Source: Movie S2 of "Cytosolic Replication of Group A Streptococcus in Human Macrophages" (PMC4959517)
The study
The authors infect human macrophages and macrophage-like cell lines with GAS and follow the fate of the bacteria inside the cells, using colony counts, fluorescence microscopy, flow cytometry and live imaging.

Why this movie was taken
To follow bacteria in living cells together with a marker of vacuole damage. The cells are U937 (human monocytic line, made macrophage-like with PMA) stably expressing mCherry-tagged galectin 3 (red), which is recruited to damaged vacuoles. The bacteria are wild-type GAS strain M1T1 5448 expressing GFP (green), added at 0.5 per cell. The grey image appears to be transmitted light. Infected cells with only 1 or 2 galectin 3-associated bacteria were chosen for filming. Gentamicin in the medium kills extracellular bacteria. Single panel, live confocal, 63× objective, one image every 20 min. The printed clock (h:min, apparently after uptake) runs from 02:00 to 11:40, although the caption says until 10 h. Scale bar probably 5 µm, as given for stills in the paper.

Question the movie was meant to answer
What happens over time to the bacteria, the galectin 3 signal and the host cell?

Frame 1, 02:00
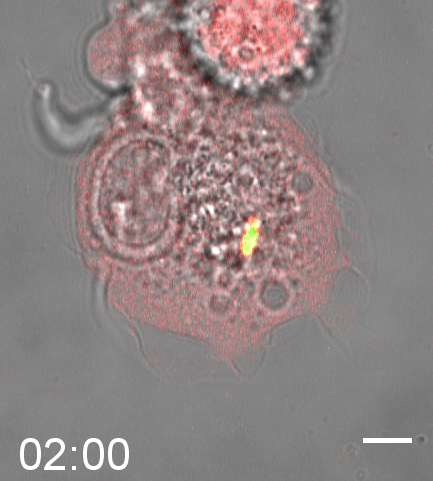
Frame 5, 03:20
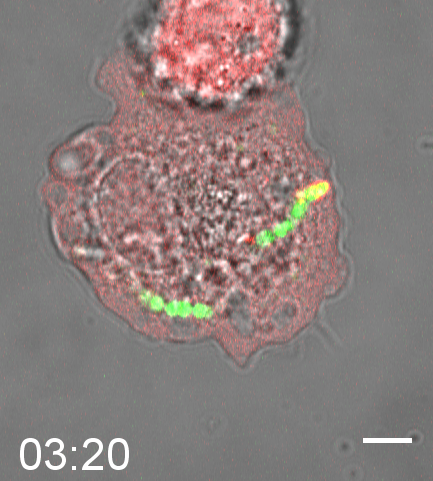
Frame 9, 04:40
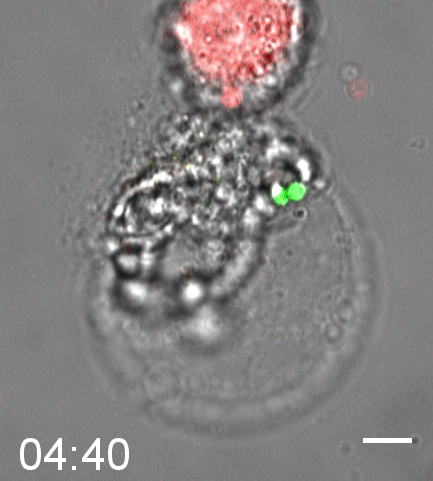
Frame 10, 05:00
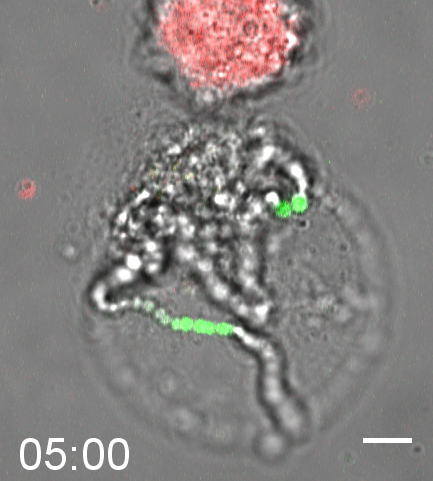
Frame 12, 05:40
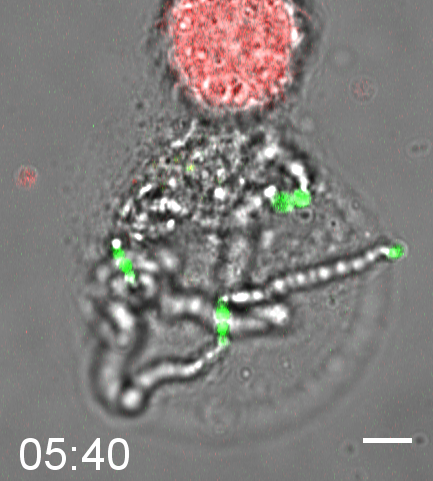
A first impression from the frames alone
The galectin 3-marked vacuole seems to be split from within: membrane remnants stay on both chain ends while unmarked cocci lengthen between them. At 02:00 galectin 3 covers the whole bacterial group (about 4 µm). At 02:20 and 02:40 it sits mainly at the two opposite ends of a longer chain, with unmarked cocci between. One terminal cap keeps a length of about 3 µm until 03:20 while the unmarked part grows several-fold, then disappears within one interval. A chain divides along its whole length, so a breached, stiff vacuole could be torn in the middle by growth and carried outward as two end caps. This would be a mechanical exit that adds to toxin pores. Cocci under the cap seem to gain little length, so they may be slower growing, or may slide out of a sleeve of fixed size. The notes record the end caps but not this geometry.

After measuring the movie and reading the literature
Damaged vacuole stays on growing chain's end
In the one cell filmed, the damage marker sits at both ends of the growing streptococcal chain, as the authors already reported, but most of it stays in one cap at one end that does not shrink, so an even tearing of the vacuole into two halves is not what the pictures show.

The tests that would decide this (z-stacks, a membrane marker, faster imaging, more cells) are missing and cannot be run on these data. What follows concerns one vacuole in one cell, seen in one plane every 20 min.

Group A streptococci escape from a damaged vacuole in a macrophage and grow as a chain. The first reader proposed that growth tears the galectin 3-marked vacuole in the middle and carries the remnants outward as end caps.

The end caps are there. At 02:00 galectin 3 covers 98% of the in-plane bacterial signal. At 02:20 and 02:40 it lies at both ends of a longer chain with unmarked cocci between.

They are unequal. The main cap, a hollow shell, is present in 5 of 5 frames and shows no shrinking trend; its red signal varies by 6-9% in eight of nine analysis settings and by 15% in the ninth. The distal patch is seen in 2 of 5 frames with 15-48% of the main cap's signal, depending on the setting. This speaks against an even split, but an uneven tear remains possible. Of five small galectin spots, three touch a chain end, more than random contact would give, which favours a link with the chain. Two do not, and one patch appears on an end that formed later and was unmarked before.

GFP under the cap is not constant: it rises 1.5-fold between frames 2 and 5, against 2.5-fold outside. Slow growth there, sliding out, and focus change cannot be separated. In-plane GFP jumps 2.5-fold in the first interval, so frame 1 probably misses bacteria and is a weak baseline.

The cap's disappearance at 03:40 is also uncertain. The green chain shortens and a bright rod in transmitted light runs about 25 px past its tip, so the capped end may have left the focal plane. Cytosolic red is unchanged, so bleaching is not favoured.

My best account is that most of the damaged vacuole stays on one end while the chain grows out of it, at about 45%. The unequal caps are seen; the mechanism is inferred.

The source paper already reports the main point: residual galectin 3 at the poles of the chain, with remnants apparently forced away from dividing bacteria. Fig 7C shows this very cell, called representative of 22. Movie S1 has no galectin channel. In Shigella, remnants are pulled away along microtubules, while broken Salmonella vacuoles can stay close for minutes to hours. What is left as new is one measurement in one vacuole, that the caps are unequal.

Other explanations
1. Tearing by growth with remnants on both ends (first reader; authors' reading in similar form), about 30%. For: gal3 at both ends in frames 2-3, C-shaped distal patch, and 3 of 5 small spots touch a chain end although random contact has a probability of about 1.4% per tip by area. Against: no measurable loss from the main cap, distal patch seen in only 2 frames. An uneven tear is not excluded.
2. Distal patch is a separate damaged endosome or new recruitment, about 35% for that patch (compatible with the asymmetric account). For: 2 of 5 small spots lie away from a chain, and a patch appears on a later-formed end (frame 5). Against: the same 3 of 5 end contacts.
3. Gal3-negative cocci inside an intact membrane, about 10%: untested here. Fig 4 shows about half of WT M49 (another strain) LAMP1-positive at 2 h, so this is not negligible.
4. Sampling of moving cocci by one plane, about 15% as the whole account: frame 1-2 jump, frame 6 cap loss.
5. Slow growth under the cap versus sliding out: indistinguishable.

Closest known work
PMC4959517 (opened; source) is the nearest: same cell, both end caps, and the idea that dividing bacteria force remnants apart. Left as new: only the measurement in one vacuole that the caps are unequal and the main one does not shrink over frames 1-5.
PMC10844605 (opened, passages): gal3-marked Shigella vacuole remnants move away along microtubules; it states that cytosolic Salmonella stays in close contact with its broken vacuole for minutes to hours. Differs: motor-driven, not chain growth.
PMC3675196 (opened, passages): SLO damages the GAS vacuole in keratinocytes; ubiquitin on GAS and/or membrane remnants. Differs: no live chain geometry in the passages read.
PMC8629118 (abstract only): EM of ruptured Salmonella vacuole membrane.
PMC10746240 (abstract only): Candida filamentation inside the phagosome coupled to escape.

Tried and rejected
Even split: not supported. Constant GFP under the cap: my first wording, withdrawn, because it rises by 26% from frame 1 and 52% from frame 2. Distal patch at one fifth of the cap: narrowed to 15-48% by setting. Distal patch merely a chance neighbour: weakened, 3 of 5 small spots touch a chain end. GFP leaking into red: rejected. Dimmer capped cocci: rejected. Bleaching as cause of cap loss: not favoured, cytosolic red 32.8 then 32.3. Residual gal3 at the frame 6 tip: none above control. Growth rate from frame 1 to 2: unusable. Movie S1: no red marker.

